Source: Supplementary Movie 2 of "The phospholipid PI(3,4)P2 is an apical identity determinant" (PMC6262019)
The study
The authors grow MDCK-II cells (canine kidney epithelial line) in Matrigel, where single cells develop into three-dimensional cysts, and test how phosphoinositide lipids and the enzymes that modify them act in cell polarization and lumen formation.

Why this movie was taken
It follows a lipid probe in living cysts during development; no inhibitor or knockdown is mentioned. Cells stably express membrane-targeted tdTomato, which outlines cell membranes, and GFP-2xPH-TAPP1, a probe that binds the lipid PI(3,4)P2. Three panels show the same field: left, membrane-tdTomato; middle, GFP-2xPH-TAPP1; right, merge (membrane magenta, probe green). The legend says inverted greyscale, but the single-channel panels here are bright on black. Spinning-disk confocal, 20x lens; three planes 5 µm apart were taken and one focal plane was chosen by hand for each time point, so focus may shift. Stated timing: every 60 min from 16 to 52 h after plating; the file's 63 frames do not match this, so the time per frame is unsure. No clock or scale bar is evident.

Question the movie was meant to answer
Where is the PI(3,4)P2 probe in the cells, relative to the membrane marker, and does this change as cysts develop?

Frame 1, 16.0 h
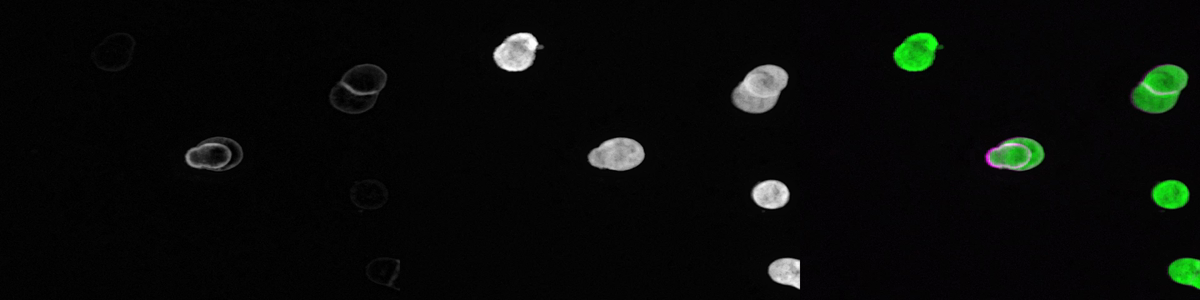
MDCK cells are kidney epithelial cells that can each divide in Matrigel to build a hollow cyst. In other work, a doublet's outer surface first carries apical proteins such as podocalyxin. The cells then internalize these proteins and deliver them to a shared initiation site on the cell–cell contact, where the lumen opens. Phosphoinositides help give each membrane its identity: PI(4,5)P2 typically marks the apical surface and PIP3 the basolateral one. PI(3,4)P2 can be made by removing the 5-phosphate from PIP3 or by phosphorylating PI4P, and this movie asks where it sits. The tandem TAPP1 PH domains bind it reversibly, so the probe collects on membranes rich in the lipid and otherwise stays in the cytoplasm.

The system is still at the one-to-few-cell stage, with no recognizable lumen. In the close-up doublet, the membrane marker is strongest along the curved contact, as expected where two plasma membranes lie together. The probe instead fills the cell bodies, with a faintly darker interior that is probably the nucleus. The pale contact in the merge need not mean lipid enrichment, because strong membrane signal over cytoplasmic probe would look the same. Expression varies between cells, so the useful readout is membrane relative to cytoplasm within each cell. No clear polarized PI(3,4)P2 pool is resolved yet.

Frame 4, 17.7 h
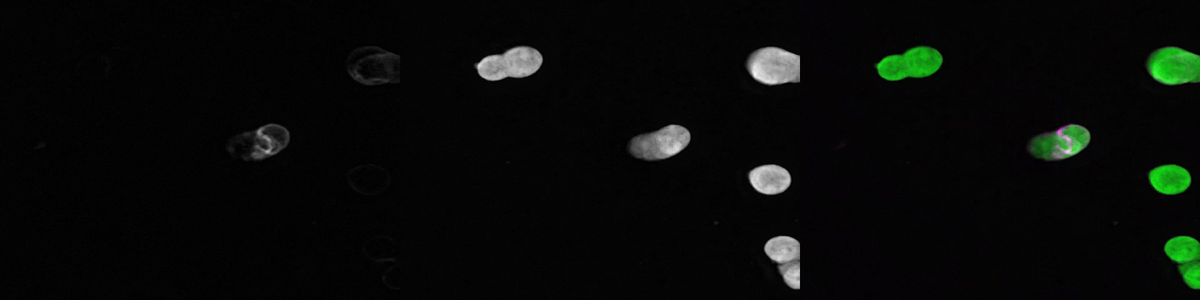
The doublets are still rearranging, their cells shifting around each other rather than settling around a fixed lumen site. In the central pair, the cells change relative position, and their contact goes from a smooth arc to a broad, blurred band and then to a looped, folded line of membrane-tdTomato. The pair near the field edge also reorients, while the single cell below it barely moves. In other work, small epithelial clusters rotate in Matrigel through actomyosin and matrix traction, and something similar is probably happening here, although tilting through a thin focal plane adds to the apparent change.

The compact upper body becomes two-lobed. This could be a division, but two stacked cells turning side by side is at least as likely.

The probe still fills the cytoplasm and does not clearly follow the folded contact, so that bright membrane is not evidence of PI(3,4)P2 enrichment. The loops could be interdigitated membrane or internalized vesicles; no lumen is recognizable.

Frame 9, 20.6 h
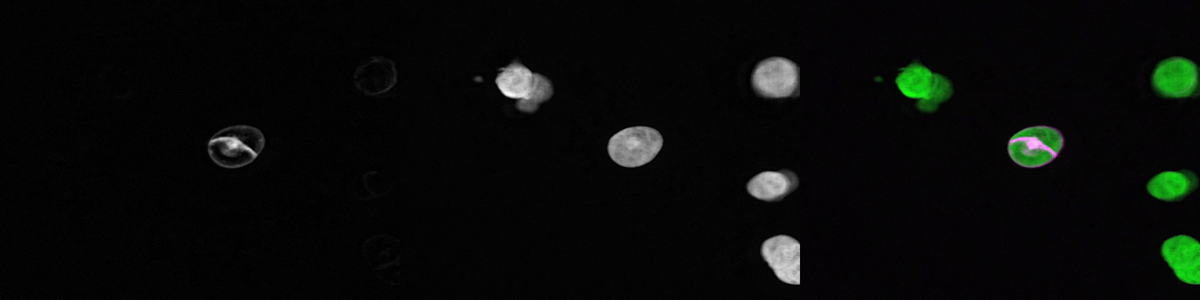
The central doublet is now organizing around one contact, and probably setting up a lumen initiation site there. Its looped membrane first blurs into a diffuse central patch, then by 19.5–20.1 h resolves into a line crossing the whole doublet, with membrane-tdTomato concentrated in a thicker patch near mid-contact. The doublet also rounds up, as expected when adhesion and cortical tension pull two cells into one compact body. The patch could be vesicles gathering to deliver apical membrane, which favours the internalized-membrane reading of the earlier loops, but a folded or tilted contact remains possible. No dark cavity is open.

The probe still fills the cytoplasm, but from 19.5 h it is brighter at this patch, by roughly 15–35% depending on the frame. Along the rest of the contact it stays within about 10% of cytoplasm, even where membrane-tdTomato is equally strong. That is the first local probe enrichment, and membrane amount alone does not easily explain it, though vesicles packed below resolution could add to it.

The upper cluster instead becomes irregular and multilobed, with a small separate fragment nearby; shape changes or blebbing explain this as well as division does.

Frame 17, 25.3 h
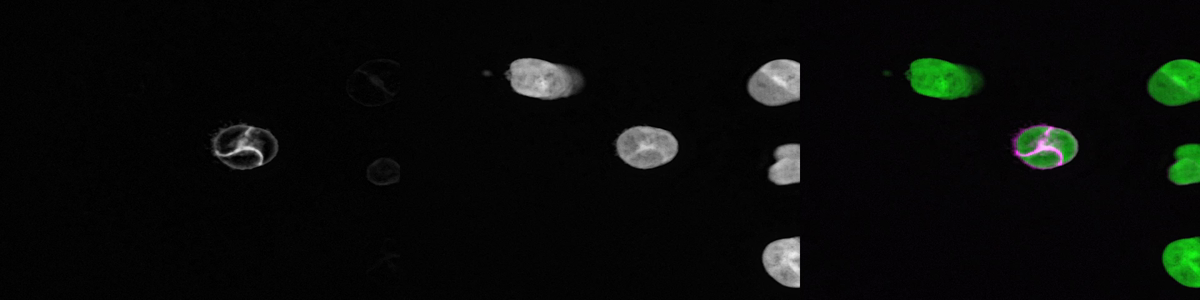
The central cluster is now gathering the PI(3,4)P2 probe into one compact focus between its cells, well before any cavity is visible. The mid-contact membrane patch condenses from 21.2 h, and the probe there rises to about 1.6 times cytoplasm at 22.4 h, by far its strongest signal so far. In other MDCK work, Rab11 endosomes carry apical cargo to the initiation site on the contact (PMC4976216), so a cluster of such vesicles is a good candidate, though this movie has no vesicle marker.

From 23.0 h at least three cells share three-armed contacts, clearest as a Y at 25.3 h. A division probably added the third cell, though none is caught and rotation could have brought a hidden cell into plane. The probe stays at the meeting point, about 1.2–1.5 times cytoplasm, while the arms rarely exceed 1.1–1.2 even where membrane-tdTomato is as strong. The hub, rather than the contacts as a whole, is therefore the enriched site.

Two edge clusters add support despite weak membrane-tdTomato: a probe line crosses the lowest one at 24.1 h, and the upper one shows a short mid-contact streak at 24.7 h that becomes a line at 25.3 h. A nascent apical site is plausible there, but without an apical marker lateral membrane remains possible.

Fine membrane spikes appear on one outer side of the central cluster from about 23.5 h, with little probe, and may be matrix-probing protrusions.

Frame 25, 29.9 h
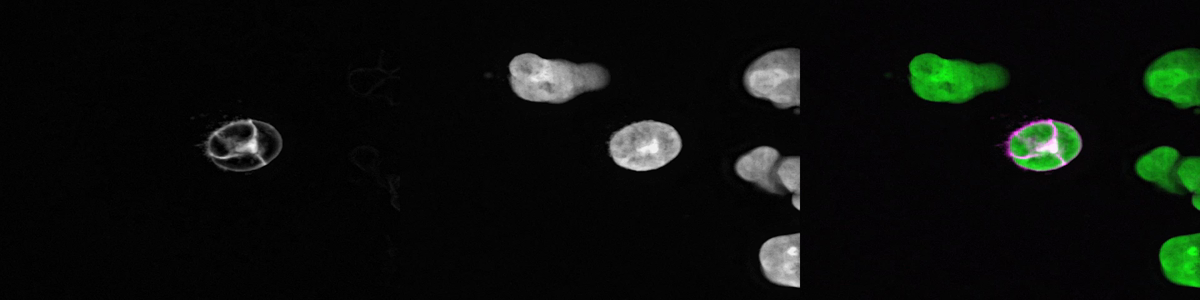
The central cluster keeps the PI(3,4)P2 probe concentrated at the point where its cells meet, as expected of a shared apical site preparing to open a lumen. Its contacts keep rearranging, probably through rotation and shifts in the section plane, and the focus weakens to about 1.2 times cytoplasm at 28.8–29.4 h before becoming a compact patch of about 1.45 times by 29.9 h. The radiating contacts stay near 1.1 there even where membrane-tdTomato is comparable. That argues against simple membrane doubling, although densely packed vesicles or folded membrane could still contribute. No clear dark cavity is open.

The separate upper cluster gathers the probe too: a bright central patch about 1.5–1.7 times cytoplasm shows at 25.9 h and again at 28.2–29.9 h. Its membrane-tdTomato has by now faded to background, so overlap from that signal cannot be producing the patch. The upper edge cluster shows that lateral contacts bind some probe: it traces a curved contact at 25.9 h, then forms a short, bright interior spot at 28.8–29.4 h. The lowest edge cluster has bright interior patches in several frames, strongest at 29.4–29.9 h, whereas the lobed cells between them show none, so clusters are progressing out of step.

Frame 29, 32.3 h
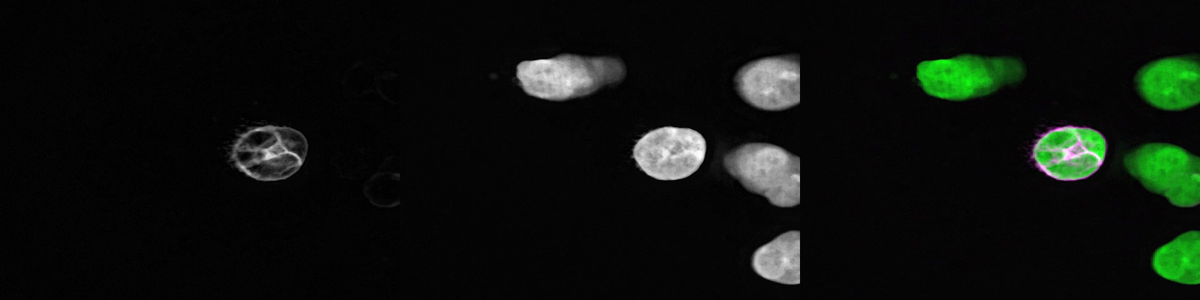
The central cluster is probably beginning to open its shared apical site, though this is not yet certain. The compact membrane and probe hub of 29.9 h stays between the cells while their contacts rearrange. By 32.3 h it resolves into a small angular space, dimmer inside and bordered by membrane-tdTomato, with the PI(3,4)P2 probe along parts of its edge. The contrast has fallen as this happens: the probe at the hub is only about 1.1–1.2 times cytoplasm at 31.7–32.3 h, and one adjoining contact is at least as bright. Apposed membranes separating as vesicles fuse and fluid enters would produce this, but a small cell tip or obliquely cut contacts could look similar.

At least four cell profiles now surround the hub. At 30.5 h two cells round up and a third bulges outward, then the outline smooths by 31.1 h. Mitotic rounding is possible, but no cleavage is seen. The matrix-facing spikes persist on the same side while the contacts shift, which suggests cells sliding past one another or a moving section plane more than simple in-plane rotation.

The upper edge cluster now holds a more lasting probe focus: a short bright streak is clear at 31.1–31.7 h and fainter at 32.3 h, after its interior spot at 29.4 h. It is probably an apical site in formation. The lowest edge cluster's patches are bright at 31.1 h and weak by 32.3 h, through dispersal or loss of focus.

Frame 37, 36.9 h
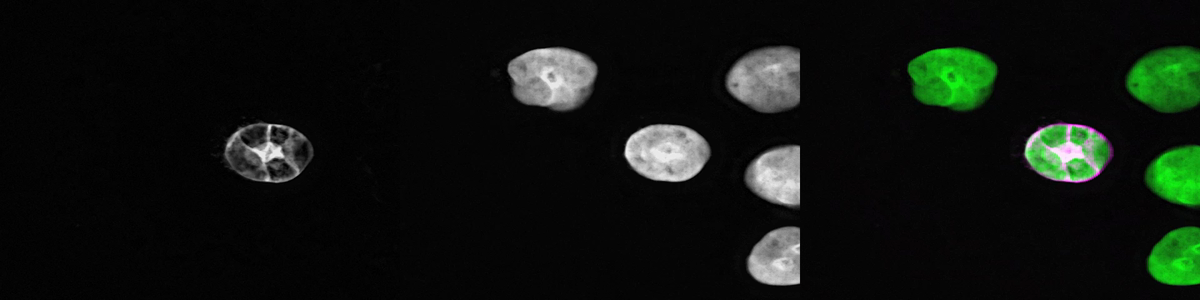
The central cluster is becoming a radial epithelium, with about five or six wedge-shaped cells sharing one apical hub, and its lumen is still narrow. The contacts become spoke-like from 34.0 h and converge on a membrane-rich star. A tiny dim centre shows at 33.4–34.0 h and again at 36.3 h but is hard to see in other frames, so the possible opening at 32.3 h has not widened steadily. A slit-like lumen passing through focus, or incomplete fluid filling, could explain this.

The PI(3,4)P2 probe barely separates hub from spokes at 34.0–34.6 h, then from 35.2 h reaches about 1.25–1.3 times cytoplasm at the hub against 1.0–1.1 on the spokes. This supports apical enrichment, though packed membrane may contribute. The matrix-facing spikes thin out, perhaps as the basal surface stabilizes.

Other clusters show the probe gathering first and a space opening within it. The upper cluster has a broad bright star at its centre at 32.8–33.4 h, a curved line at 35.7 h and a dark spot rimmed by probe at 36.9 h. The lowest edge cluster shows a probe-rich ring around a dim core by 36.3 h. Both are probably small lumens. Membrane-tdTomato in these clusters has faded to background, probably through lost expression, so their probe cannot be compared with membrane, but neither can it be spill-over from that marker. The upper cluster also loses its trailing lobe by 35.2 h, through retraction, detachment or loss of focus.

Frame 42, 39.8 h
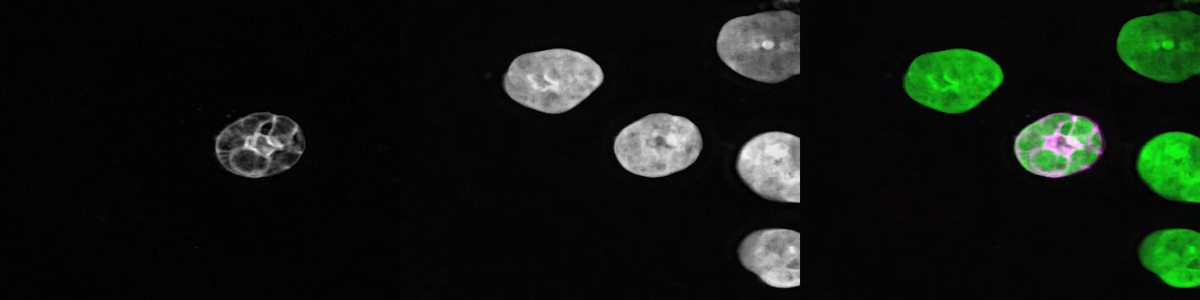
The central cluster is probably opening its lumen more convincingly now. The membrane-rich star becomes a squarish rim around a small dim centre at 37.5 h, looks compact again at 38.1 h, then surrounds a broader angular space from 38.6 to 39.8 h. At 39.2–39.8 h the PI(3,4)P2 probe in this centre falls to about 60% of the cytoplasmic level, so cytoplasm is probably excluded, as fluid entry would produce. The membrane-tdTomato still seen inside may be apical membrane above or below focus, or material within the lumen.

The probe on the rim is no longer distinct from the spokes, about 1.1 times cytoplasm on both, after about 1.3 against 1.1 at 38.1 h. A thin rim beside a dark space is averaged down, so this need not mean lipid loss. The brightest patch beside the lumen at 39.8 h spreads into one cell's body, so it is not simply apical membrane.

One cell beside the hub is rounded and strongly outlined at 39.2 h, and smaller profiles with a new contact lie there at 39.8 h. Mitotic rounding and division would fit, but no furrow is caught and a moving section plane could mimic it.

Other clusters' probe-rich rings and spots change into lines and back, consistent with narrow apical sites turning through focus. The upper edge cluster shifts abruptly toward a neighbour first seen at 39.2 h, and may be joining it; a round body about twice as bright as its cytoplasm appears at its centre at 39.8 h.

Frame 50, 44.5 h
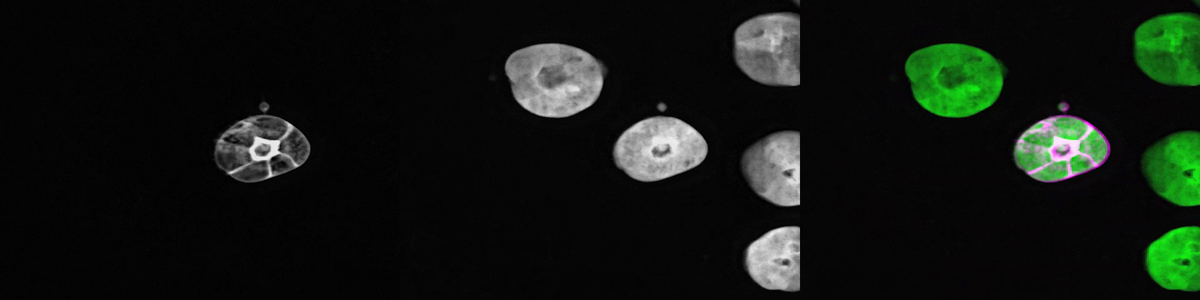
The central cyst now keeps an open lumen, while one part of its wall appears to be shedding cell material. A small cavity stays present from 40.4 h and is widest and clear at 43.3 h. Fluid entry is probably holding the apical surfaces apart, but width fluctuates, so the lumen is stabilizing more than steadily growing. Seven or eight cell profiles surround it at 40.4–42.7 h and about six at 43.9–44.5 h, a difference the section plane can explain.

From 40.4 to 42.7 h a wedge of one or two cells at one end is bright with probe throughout its cytoplasm. At 43.3 h that region is filled with small round membrane profiles, and a membrane-bound body with a thin tail appears just outside the cyst. A probe-bright lobe then hangs into the lumen at 43.9–44.5 h. A dying cell breaking up and being extruded would fit, but no death marker is shown.

The wedge and lobe inflate the probe signal at the lumen border. On the opposite side the rim is only about 15% above cytoplasm at 44.5 h, against about 4% on the spokes and outer membrane, so any apical bias is small here.

Other clusters open too. The lowest edge cluster has dark cavities from 40.4 h, with a probe-lined one at 42.1–42.7 h. The neighbouring cluster goes from probe-lined slit at 42.7 h to rounder cavity at 43.9 h, broader still at 44.5 h. In the upper edge cluster, the probe-rich body abuts a dark cavity at 42.1 h and may be luminal debris. All clusters stay separate, so the earlier suggested merger is unsupported.

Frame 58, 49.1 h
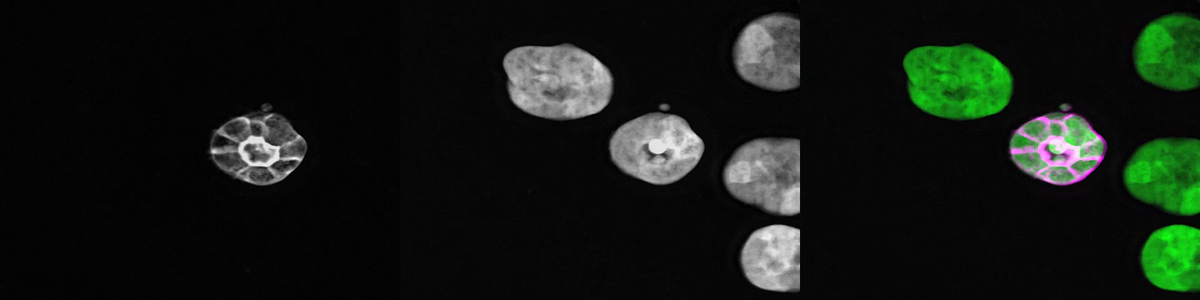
The central cyst is collecting shed material inside its lumen while its cells rearrange around it. The probe-bright lobe of 44.5 h becomes a distinct body at 45.0 h, with a smaller lobe beside it, and enlarges to a compact round mass by 48.5–49.1 h. The adjoining wall is also 20–35% brighter than the opposite wall. This favours the shed-material reading, probably an extruded cell or fragments with concentrated cytoplasm, perhaps still attached. Its brightness therefore does not report apical PI(3,4)P2, and the lumen border away from it is mostly only 5–20% above cytoplasm, no more than the spokes.

At 47.4 h one cell is large and rounded, a lower cell holds a ring-shaped membrane profile, and the lumen is pressed into a slit that reopens by 47.9 h. Mitotic rounding would explain the large cell and a vacuole or a second rounding cell the ring, but no furrow is caught. About eight or nine profiles ring the cavity by 49.1 h, close to the number at 41.5 h, so the rise from six at 44.5 h does not by itself show division.

The clearest probe-lined lumens are in other clusters: the neighbouring cyst's at 46.8–47.4 h, and the lowest cluster's ring at 46.2–47.4 h, beside a dark space at the field edge, either an extra lumen or a vacuole. In the neighbouring cyst a separate small probe-bright ring appears in the wall at 46.8 h, and at 48.5 h a round body presses into its enlarged cavity. The cavities are indistinct by 49.1 h, probably through focus rather than collapse.

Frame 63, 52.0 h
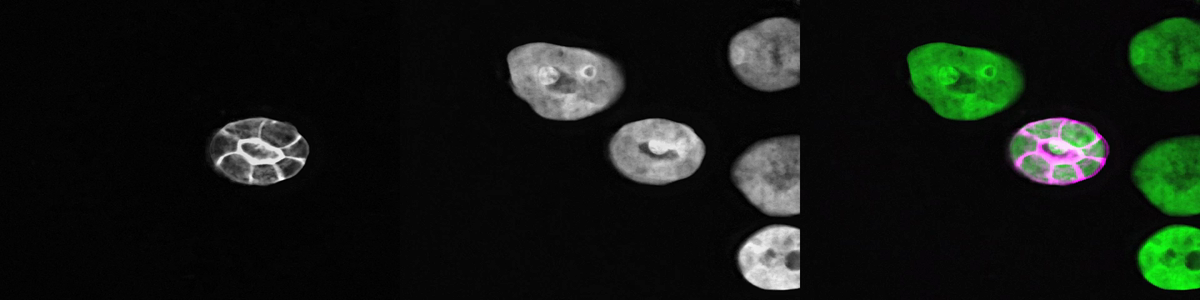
The central cyst ends as a rounder-edged, single-layered epithelium around one lumen, its cells probably tightening against each other under cortical tension. An upper cell still bulges at 50.3 h, but the outline smooths into an oval by 51.4 h. The lumen lengthens more than the cyst does, from about 1.3 to 2 times as long as wide. About eight cells still border it, so further division is not evident. The probe-bright luminal body persists and becomes oval, consistent with trapped cell material deforming with the cavity, and it stays against the probe-bright part of the wall, so it may still be attached.

The neighbouring cyst's cavity is clear again at 50.8 h, supporting loss of focus over collapse. Two round structures remain with it at 52.0 h: a granular body pressed into the cavity, probably shed material, and the smaller probe-rimmed ring in the wall first seen at 46.8 h, which could be a vacuole or small extra lumen. The lowest cluster shows a probe-edged cavity at 50.3 h, narrower later, and a second at the field edge, favouring multiple lumens, although one curved lumen could be cut twice.

In the central cyst, the lumen border away from the luminal body is about 10–15% above cytoplasm, no more than the lateral contacts, and the matrix-facing membrane is within about 15% of cytoplasm. Apical PI(3,4)P2 enrichment is therefore not distinct there at the end; the probe-edged cavities of other clusters show it better, without a membrane comparison.

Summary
MDCK cells build a cyst by turning a shared cell–cell contact into an apical surface, then separating the apposed membranes around fluid. At 16.0 h the clusters are one or a few cells, and the PI(3,4)P2 probe fills the cytoplasm. The central doublet's contact rearranges, probably through rotation, until a membrane and probe patch forms on it from 19.5 h and condenses at 21–22.4 h. At least three cells meet around this hub from 23.0 h. A possible opening at 32.3 h nearly closes while the cells become radial wedges (34–37 h). A cavity is present from about 40.4 h and clear at 43.3 h; its width fluctuates, as expected if fluid entry and cell tension compete. Seven or eight cell profiles surround it at 40.4–42.7 h and about eight at 52.0 h, with about six at 44.5 h, so late cell addition is not shown. The cluster's sectioned area grows about threefold overall. From 40.4 h a probe-bright part of the wall appears to break up and shed material into the lumen and outside. The cyst ends as a smooth, single-layered oval around one elongated lumen. Other clusters open cavities on their own schedules.

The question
Partly answered. The probe is mainly cytoplasmic at 16.0 h. It then gathers where the cells meet, reaching about 1.6 times cytoplasm at 22.4 h and 1.45 times at 29.9 h, while contacts with comparable membrane-tdTomato mostly stay near 1.0–1.2. At 35–38 h the hub is still about 1.25–1.3 times. As the lumen opens, the rim falls to about 1.1–1.2, close to lateral contacts, if the shed body and bright wall are left out. A thin rim beside a dark cavity is averaged down, so this is not proof of lipid loss. The matrix-facing membrane shows little probe. PI(3,4)P2 therefore appears biased toward the forming apical site, most clearly before the lumen opens. Other clusters agree, with probe foci, then probe-lined cavities, but they lose membrane-tdTomato to background, so no membrane comparison is possible there; their foci do rule out spill-over from that marker. In the paper's companion movie, the probe is about 1.1–1.8 times brighter where Rab11a gathers, so part of the early focus is probably apical endosomes. No apical marker or non-binding probe is shown, so neither lipid specificity nor a need for PI(3,4)P2 is established.

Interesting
First, a wedge of wall is probe-bright from 40.4 h, fills with round membrane profiles at 43.3 h as a tailed body appears outside, and is followed by a probe-bright body in the lumen from 45.0 h. A dying cell shed to both sides is likely, with moderate confidence. Full z-stacks at shorter intervals, with nuclear and caspase-3 reporters, would test this and show whether the luminal body stays attached.

Second, matrix-facing spikes rich in membrane-tdTomato project mainly from one side of the central cluster from about 23.5 h, thin out by about 37 h and are largely gone by 44.5 h. They could probe or pull on matrix until the basal surface matures. Their presence is clear, but their function is a guess. Imaging F-actin, integrin and laminin, and inhibiting Arp2/3 or formins, would test it.

Third, a probe-rimmed ring lies in the neighbouring cyst's wall from 46.8 h, beside a granular body in its cavity, and the lowest cluster has two cavities. Extra lumens, vacuoles or shed bodies are all possible, so confidence is low. Podocalyxin and ZO-1 staining would identify lumens, an endolysosomal marker would identify vacuoles, and three-dimensional imaging would show whether the cavities connect.

